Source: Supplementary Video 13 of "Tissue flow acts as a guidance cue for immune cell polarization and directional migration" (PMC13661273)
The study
The authors dissect the anterior ventral blood island region (ectoderm plus mesoderm, including the precursors of embryonic myeloid (EM) cells, the first immune cells) from stage-18 Xenopus laevis embryos, culture it on fibronectin-coated dishes, and test what affects the migration of EM cells.

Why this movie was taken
It compares explants on two substrates. Left panel, "Control condition": normal fibronectin coating (10 µg/ml in the methods). Right panel, "Diluted fibronectin": a low coating (0.5-0.6 µg/ml in the methods). Each panel shows one explant, plated with the ectoderm facing up and the mesoderm against the dish. Grey appears to be transmitted light; magenta is most likely the fluorescent dextran injected into the C1 blastomeres to label EM cells, as elsewhere in the paper (the caption does not state it). The printed clock runs from 00:00 to 19:00, read as hours:minutes; 229 frames fit the stated 5 min interval. Scale bars 200 µm.

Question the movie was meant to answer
Does the amount of fibronectin on the dish affect how the explant's outline and area change over time, and how do the labelled cells behave in each condition?

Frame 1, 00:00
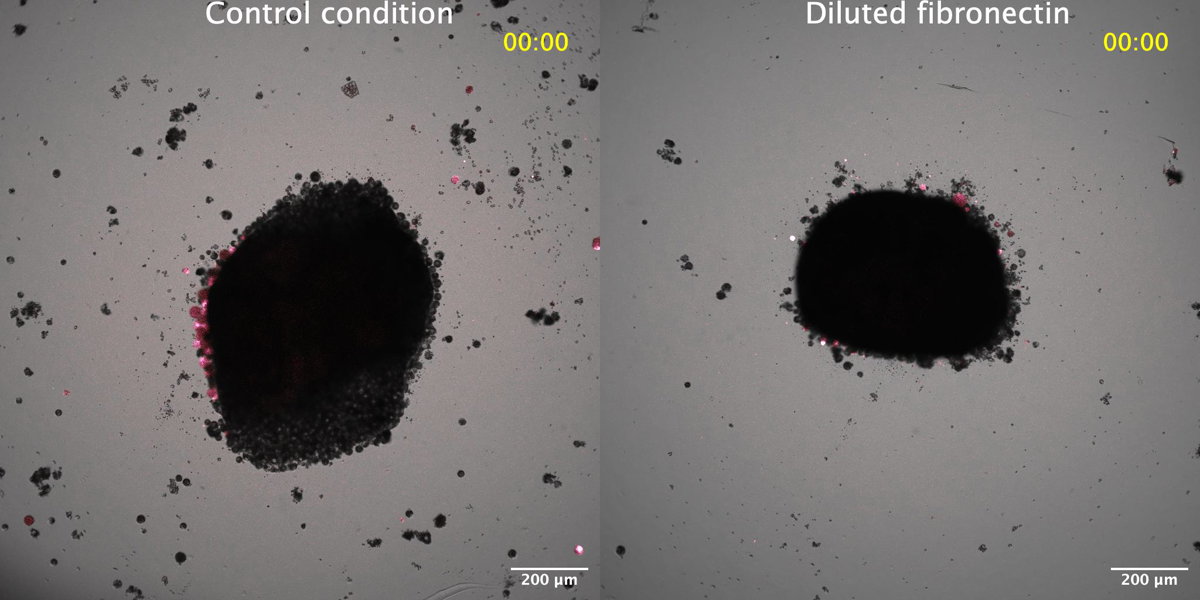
Each explant is a two-layered piece of embryo: an ectodermal sheet above mesoderm that includes the embryonic myeloid precursors. In the embryo, these cells leave the anterior ventral blood island and disperse through the tissues before circulation begins. Here the mesoderm faces fibronectin, which in Xenopus mesoderm is known to be gripped mainly through α5β1 integrin. That grip lets cells anchor protrusions and pull, while cell-cell adhesion and cortical tension tend to round the tissue up. Reducing fibronectin should shift this balance, so the experiment asks whether the tissue still spreads and whether the myeloid cells can move within or out of it.

At the start, both explants are compact and thick, their yolky cells blocking most of the light. The control tissue thins at two opposite ends into layers where individual round cells can be resolved, either early flattening or simply thinner cut tissue. The diluted-fibronectin explant is smaller, smooth and uniformly dense, so each must be judged against its own starting area. Dextran-labelled cells, presumably myeloid precursors, line one flank of the control as rounded cells without clear protrusions; only a few show at the other explant's rim. More may lie hidden, since the opaque tissue probably masks their fluorescence. The scattered cells outside are probably dissection losses, not migrants.

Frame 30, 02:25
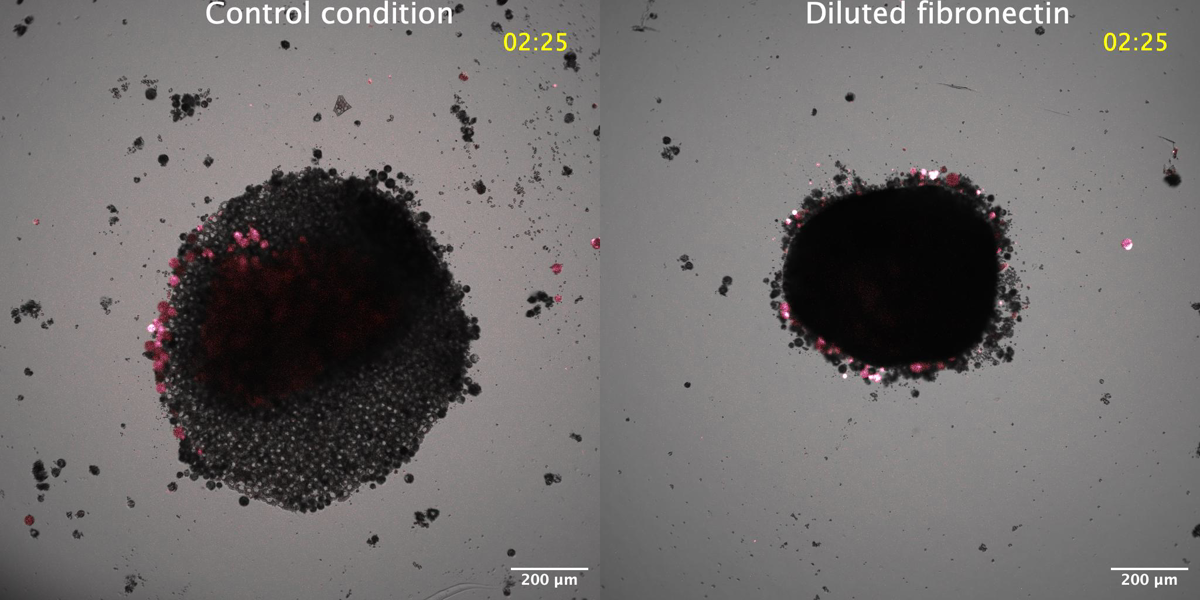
The control explant is spreading over its substrate: within two and a half hours it covers roughly half again its starting area, while the dense mass shrinks to an off-centre core surrounded by thin tissue. Spreading is gradual and coherent, with neighbours staying packed together. Mesoderm cells are probably engaging fibronectin through integrins and pulling the sheet outward, with cells from the thick mass intercalating into thinner layers. The thin ends seen at the start were therefore likely early spreading, at least in part.

Labelled cells on the control flank move outward by about 100 µm with the tissue edge, so they may be carried passively. The labelled group emerging deeper inside is probably unmasked by thinning rather than newly arrived.

On diluted fibronectin the core stays rounded and opaque. Its outline grows by only about a fifth, partly because more rounded cells, labelled ones included, collect at its rim, consistent with weak grip and loose shedding. The isolated labelled cell farther out sweeps in from beyond the view after 02:10 at well over 10 µm/min, far too fast for crawling, so it is adrift rather than an emigrant.

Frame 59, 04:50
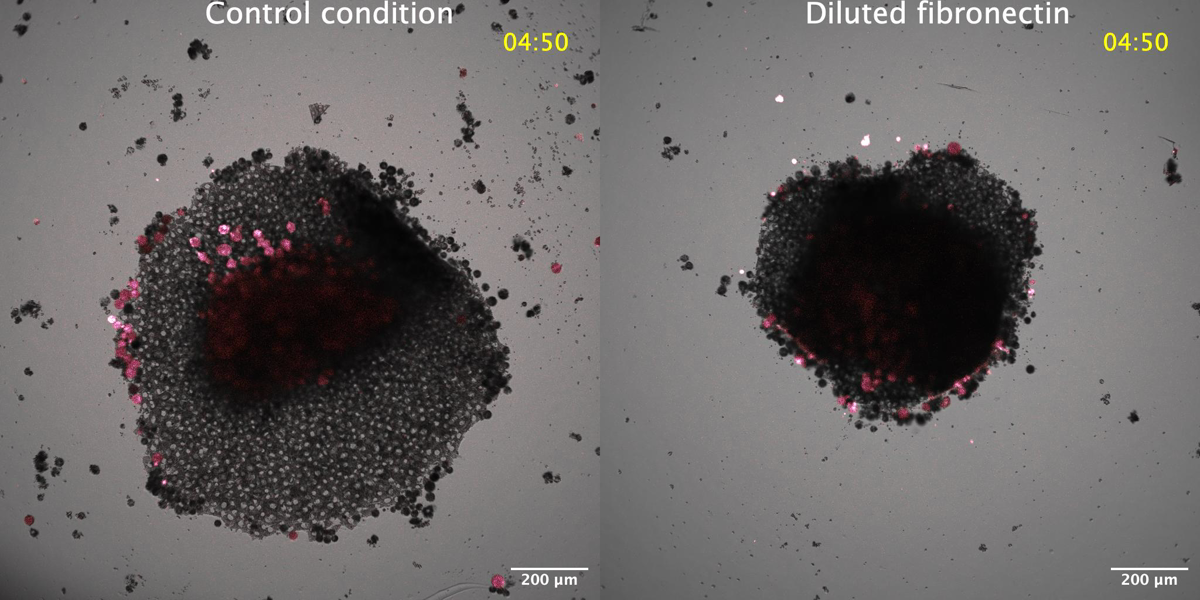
The diluted-fibronectin explant has now started to spread, gaining about two fifths in outline area, so its slow start was a delay. Its smooth, dense mass holds until about 02:50. Cells then flatten out from one flank, followed by the shoulder across from it and more weakly the lower edge, leaving resolvable cells around a core that is still as large as before. The first thin tissue therefore comes from the flanks, while the thick centre has yet to empty. Sparse ligand probably slows the build-up of integrin contacts until traction overcomes tissue tension, though this explant's initial thickness could also cause the lag.

The control keeps spreading coherently, gaining roughly another third in area. Its inner labelled cells loosen from a cluster into separate, still rounded cells; sheet stretching could do this without active migration, and more cells are probably being unmasked. Its flank cells still ride the edge.

On low fibronectin, labelled cells also mostly stay at the rim, while deeper signal emerges as tissue thins. A few very bright, compact bodies now lie beyond it, more likely shed or dying cells than migrants. The drifting labelled cell sweeps on past the explant and is gone by 03:10.

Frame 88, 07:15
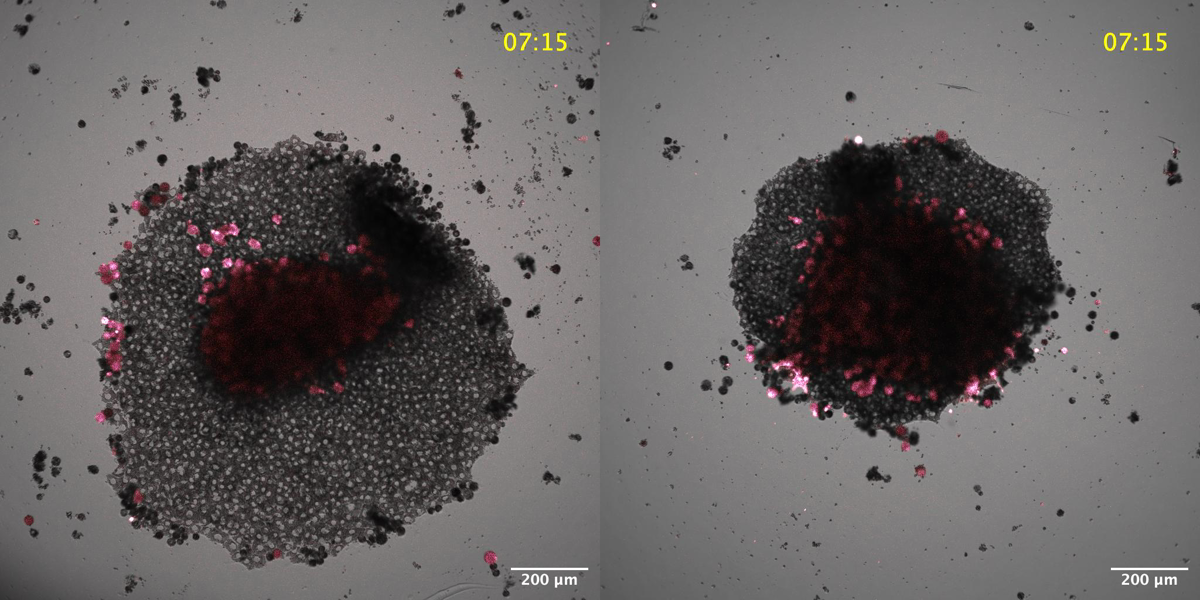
The low-fibronectin explant is now properly gripping the dish: its area grows by roughly a quarter, against perhaps a fifth in the control, whose expansion is slowing. Along its two upper flanks, loose round rim cells give way to a thin, continuous margin, scalloped by 07:15. Such arcs suggest tension along the edge between better-anchored points, as might occur where adhesions are sparse. The lower flanks stay ragged and shed more round cells. Its thick core narrows little, whereas the control's core is a much smaller share of its tissue.

From about 06:00, labelled cells become visible around the low-fibronectin core, first singly and then in groups. They brighten largely in place, so thinning is probably unmasking them, with some local movement possible. On the lower flank, a gap opens between core and margin by 06:50; labelled cells bordering it look drawn out, through either their own protrusions or stretching.

The control's inner labelled cells shift only locally, and its flank cells remain at the edge, so neither group clearly disperses.

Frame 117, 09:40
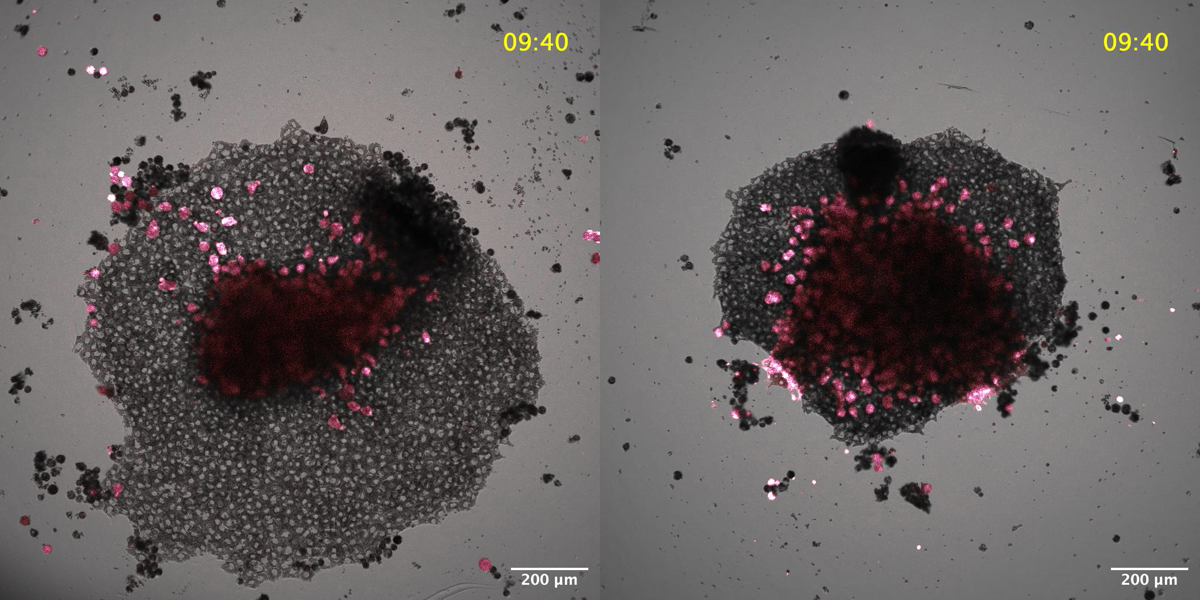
The labelled cells around the control core are now beginning to disperse. Below the core, a pair becomes a short chain from about 08:00 and separate cells by about 08:35, up to about 90 µm out, while the core barely changes. Some cells look briefly elongated. The leading cell moves outward by roughly 80 µm while the sheet cells around it move by only 30-40 µm, so the sheet carries it about half the way and active crawling over or between sheet cells probably supplies the rest, although matching individuals between frames is uncertain. The control rim also stops carrying its labelled cells: many fall behind the advancing margin or vanish from it, while others collect in loose, probably shed clumps outside.

Both sheets keep spreading, by roughly 13% each. On diluted fibronectin, the margin draws into pointed corners joined by arcs, consistent with tension between sparse anchor points. A nearly complete ring of labelled cells appears around its core, mostly through unmasking, but a few then separate outward by about 50 µm. At its two lower notches, labelled cells stay clustered and spiky, suggesting protrusions that hold on without net migration.

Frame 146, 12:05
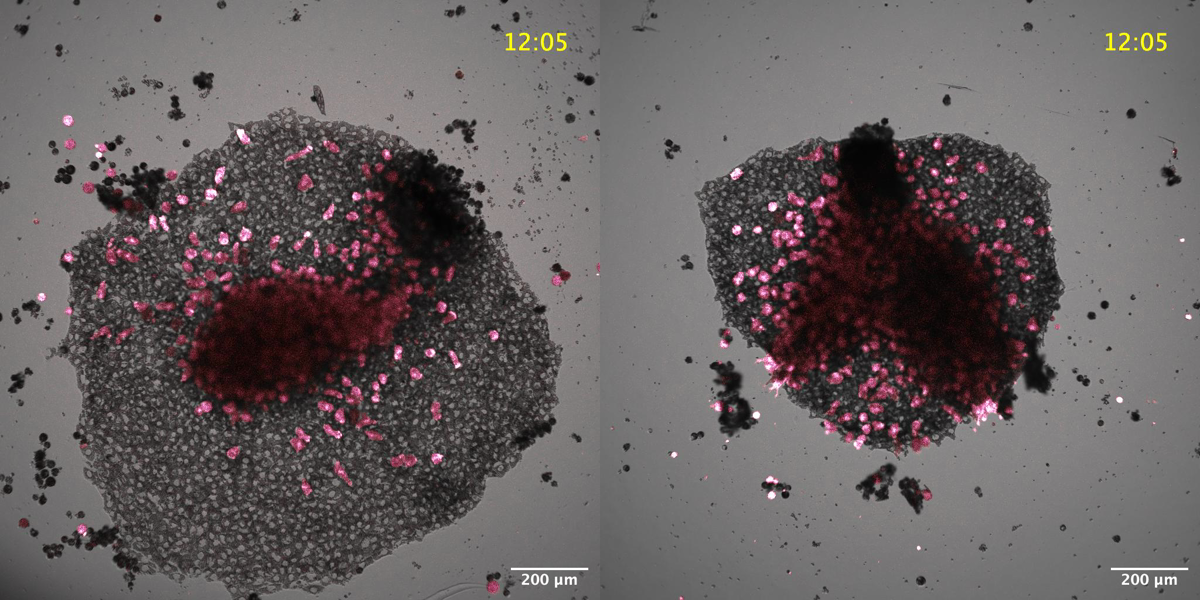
The control's myeloid precursors are now dispersing as separate cells, which strengthens the case for active migration. The core hardly changes and the visible sheet gains only a little over a tenth in area, yet the leading labelled cells below the core go from about 90 to roughly 200 µm away, while the sheet cells they cross shift outward by only 30-45 µm. Many become elongated from 10:30, often pointing outward, while others turn sideways or stay round, as in loosely directed crawling. Above the core they scatter through the sheet, some as far as its margin, and more probably keep emerging from the core. By 12:05 the sheet's lower edge is touching the edge of view.

On diluted fibronectin, the sheet stalls: its area barely changes, and a pointed corner and a brief spike pull back, consistent with adhesions too weak to hold tension. Its core still thins on one side and clears from the lower lobe, exposing labelled cells. Some above the core also scatter, a few nearly reaching the margin. Low ligand thus does not block dispersal. The similar timing may reflect an intrinsic programme; in the embryo these cells start to colonise at stages 19-20 (PMC13607135), soon after the stage of dissection.

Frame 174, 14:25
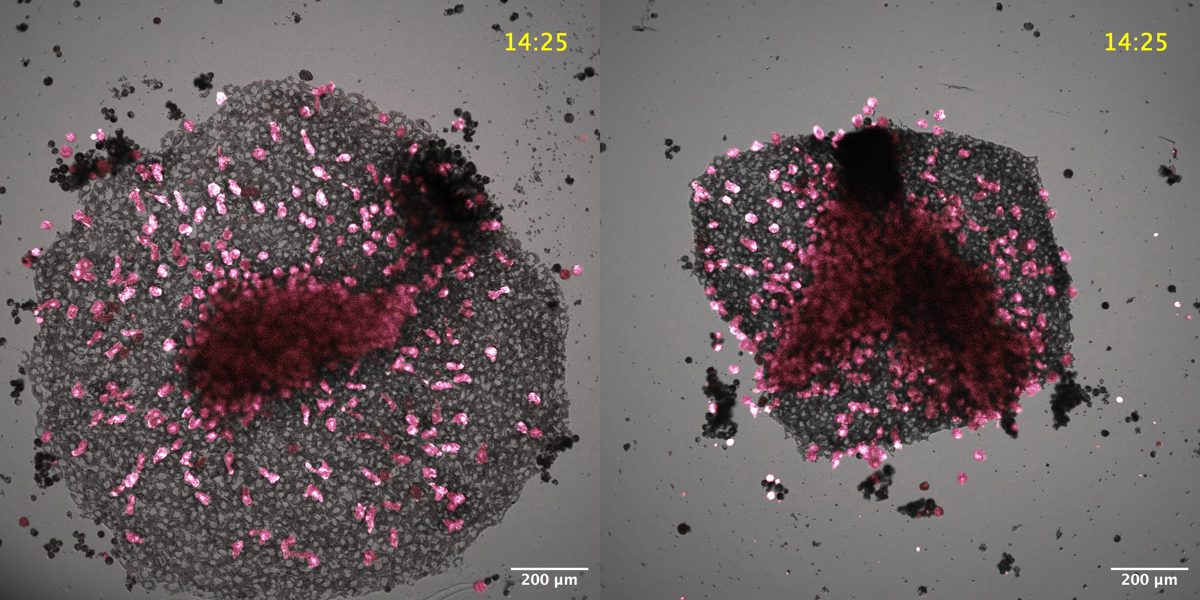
The control's myeloid precursors now disperse throughout most of the sheet. Below the core, the leading front advances by about 170 µm, to roughly 400 µm from the core, at about 1.2 µm/min. The sheet is also growing, by about a quarter in area even though its lower edge is now cut off by the view, but the sheet cells below the core shift by only about 15-45 µm and the core barely moves. Such a mismatch argues strongly for active migration. Many cells are elongated, often pointing away from the core, while others turn sideways. Labelled cells become much more numerous, probably released from the core rim, though some unmasking or division cannot be excluded. Some now also lie on or in the dense mass at the control's margin, which carried almost none before. Their fairly even spacing might reflect mutual repulsion or simply random spreading.

On diluted fibronectin, the sheet regains about a tenth in area, but its sides stay nearly straight between corners, suggesting tension. Its labelled cells spread too, but more of them look round and they soon reach the nearby margin, where they collect from about 12:50; by 14:25 a few sit just outside, either crawling off or detaching. The spiky notch clusters also loosen, so their hold was temporary. Low ligand thus mainly limits the tissue available for dispersal, perhaps along with cell elongation.

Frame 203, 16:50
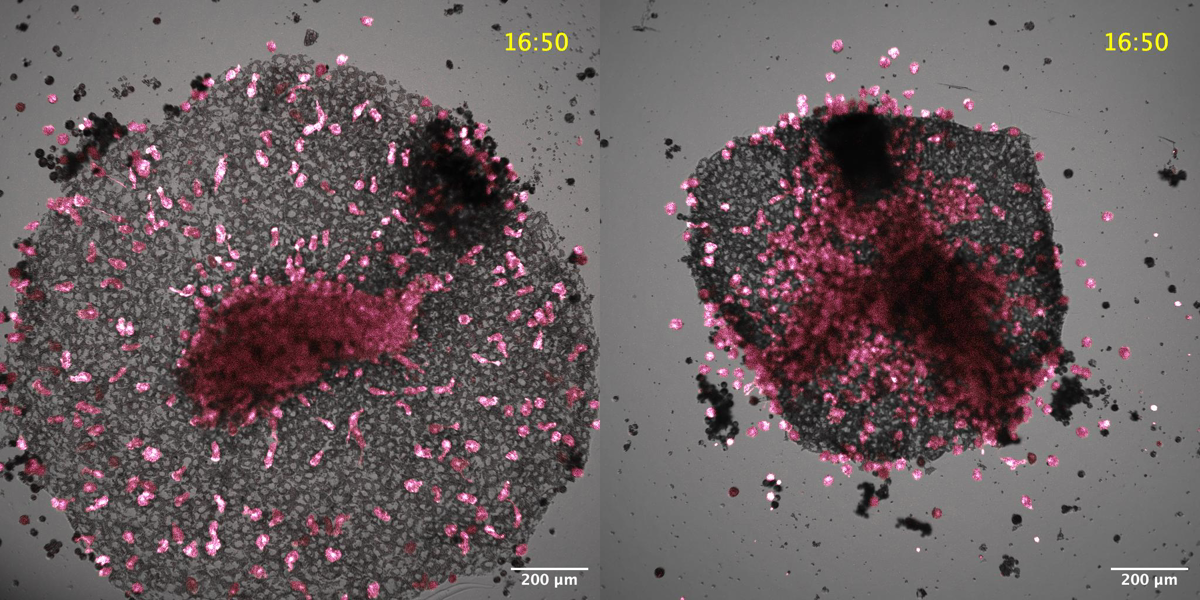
On diluted fibronectin, the labelled cells are now leaving the tissue. They line more of the margin from about 14:50, and by 16:50 about twice as many lie outside as at 14:25, on several flanks and up to roughly 150 µm away, while the outer sheet becomes sparser. Gradual spread on several sides favours crawling over one-way drift, but their mostly rounded shape suggests weak grip, so some may simply have detached. The sheet gains little: its corners round off around 15:15-16:00, and part of one lateral edge darkens into a band from about 15:25, probably thickening or folding under tension. Its core loosens into resolvable labelled cells, replenishing the inner tissue.

The control's sheet still expands and now reaches the view's edge on three sides. Its labelled cells stay widely spaced inside it, with only a few seen beyond the visible margin, up to about 120 µm away. Others gather on the dense mass at its margin, which is thinning. Farther out many look rounder, whereas elongated cells radiate from the core by 16:50, suggesting continued release. Ample fibronectin probably retains them mainly by giving them more tissue to cross, although direct effects on adhesion remain possible.

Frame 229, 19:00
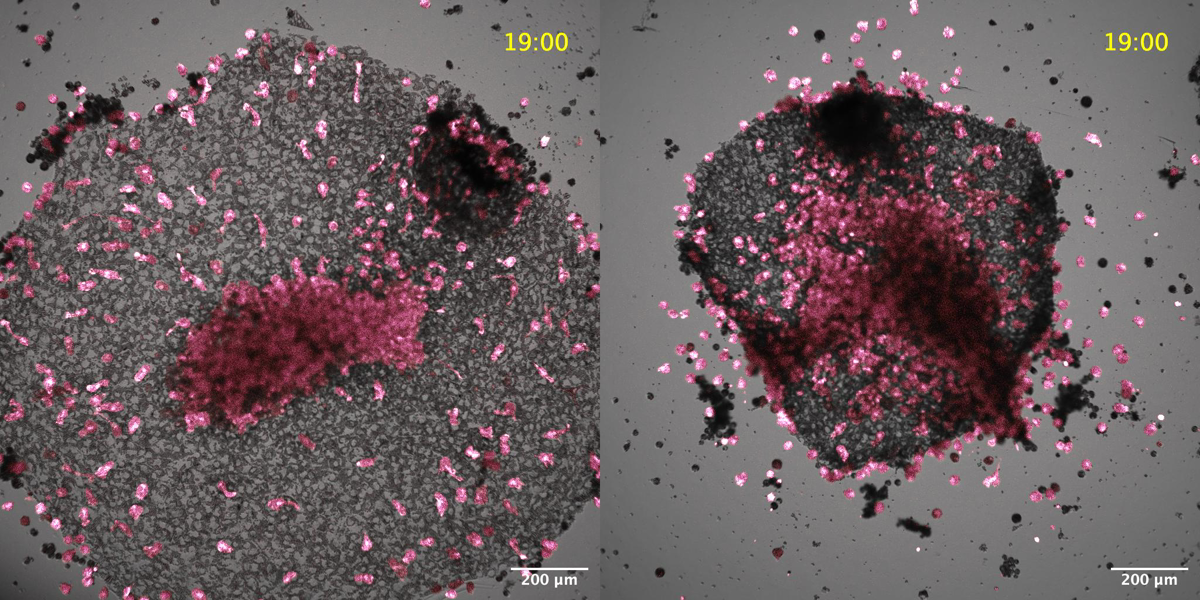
On diluted fibronectin, the sheet now seems to be losing its balance between grip and tension. Both lower flanks draw inward by some 25-40 µm, giving a narrowed lower lobe, while the opposite margin and its dense mass shift outward by about 50 µm, so the tissue changes shape with little net spreading. The dark band already lining part of one lateral edge extends along its whole length from about 17:45, and the drawn-in flanks darken too, consistent with cells piling up or folding where sparse adhesions yield. Labelled cells keep leaving on all sides, nearly twice as many as at 16:50; they are mostly rounded, most within about 200 µm of the sheet and one or two much farther off, while the core continues to loosen. Such sustained spread favours crawling, although drift of detached cells may contribute.

The control's sheet extends past the view, so its final area and any escape along its hidden edges cannot be measured. On the visible margin, a handful of labelled cells lie outside, up to about 180 µm away, so leaving the tissue is not unique to low ligand, only far rarer in view. Its core barely shifts, but one end broadens and thins. Below the core the radiating cells are mostly gone and the tissue holds about half as many labelled cells, so release on that side has probably slowed. Labelled cells still crowd between the core and the thinning marginal mass, and many line that mass's outer rim.

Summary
Each explant spreads when mesoderm traction on fibronectin, probably through integrins, overcomes tissue tension and cell-cell adhesion. The control flattens from the first hours, leaving a dense core within a thin sheet. The low-fibronectin explant holds its thick mass until about 02:50, then spreads from its flanks before its core shrinks; by 09:40 the control covers about 2.8 times its starting area and the other about 2.4 times, or 3 times if only its dense mass is counted at the start. Afterwards the control reaches almost fourfold by 14:25, with its lower edge already cut off by the view. The other explant stalls until about 12:50 and gains only about a fifth between 09:40 and 19:00. Its edges run straight or arced between corners, one of them darkens from about 15:25, and the lower flanks draw in after 17:35, consistent with tension defeating weak anchorage.

Early labelled-cell appearance is mostly unmasking as tissue thins. From about 08:30 in the control, and 09:00-09:40 on low fibronectin, presumed myeloid precursors separate from the core. Between 12:05 and 14:25 the control's front advances at about 1.2 µm/min, roughly 170 µm, while the sheet beneath moves 15-45 µm, indicating active migration, and many cells elongate. On low fibronectin, rounder cells reach the margin from 12:50, and their escape becomes widespread after 14:50.

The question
The movie answers partly. Low fibronectin is associated with delayed spreading, an early plateau and late edge retraction (04:50, 12:05, 19:00). However, fold gains are still fairly close at 09:40, so the final size difference partly reflects the smaller, thicker starting explant (00:00). Labelled cells disperse in both conditions from about 08:30-09:40. In the control they stay mostly within the sheet, are more often elongated (about 40% against 20% at 14:25), and only a handful are seen outside it; on low fibronectin they are rounder, crowd the margin and many leave (14:25, 19:00). With one explant per condition, an uncertain label and the control cropped late, neither causation nor final control area and escape can be settled. Displacement maps of what appears to be another diluted-fibronectin explant (Supplementary Video 14) show its moving area contracting to a strand, which fits weak anchorage. A control explant in Supplementary Video 12 also has labelled cells beyond its edge, so escape alone does not mark low fibronectin.

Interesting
1. Dispersal starts at a similar time despite different sheet areas. This could mean a stage-dependent switch to motility; moderate to low confidence, since opacity hides earlier movement and each condition has one explant. Explants from different stages, with tracked nuclei, would test whether onset follows embryonic age or time in culture.

2. Many labelled cells leave the low-fibronectin sheet, most reaching up to about 200 µm beyond it. Myeloid cells may need less fibronectin than the sheet, or may be crowded out or detach. Escape is clear; its mechanism is uncertain. Explants matched for size, fast imaging of protrusions, gentle washing and integrin blocking could separate these.

3. Both explants keep an opaque mass at one margin, clear in the control by 04:50 and in both by 09:40. It carries little label at first, but in the control labelled cells move onto it from about 12:30 and line its outer rim by 19:00 as it thins; on low fibronectin they crowd the margin beside it. It might be the cement gland, which is highly pigmented (PMC1899173) and lies near this region, or residual yolky or folded tissue; low confidence. Labelled cells might be attracted to it, retained by it or simply pass it. Cement gland markers, sections and dissections excluding it would show its identity and any influence.

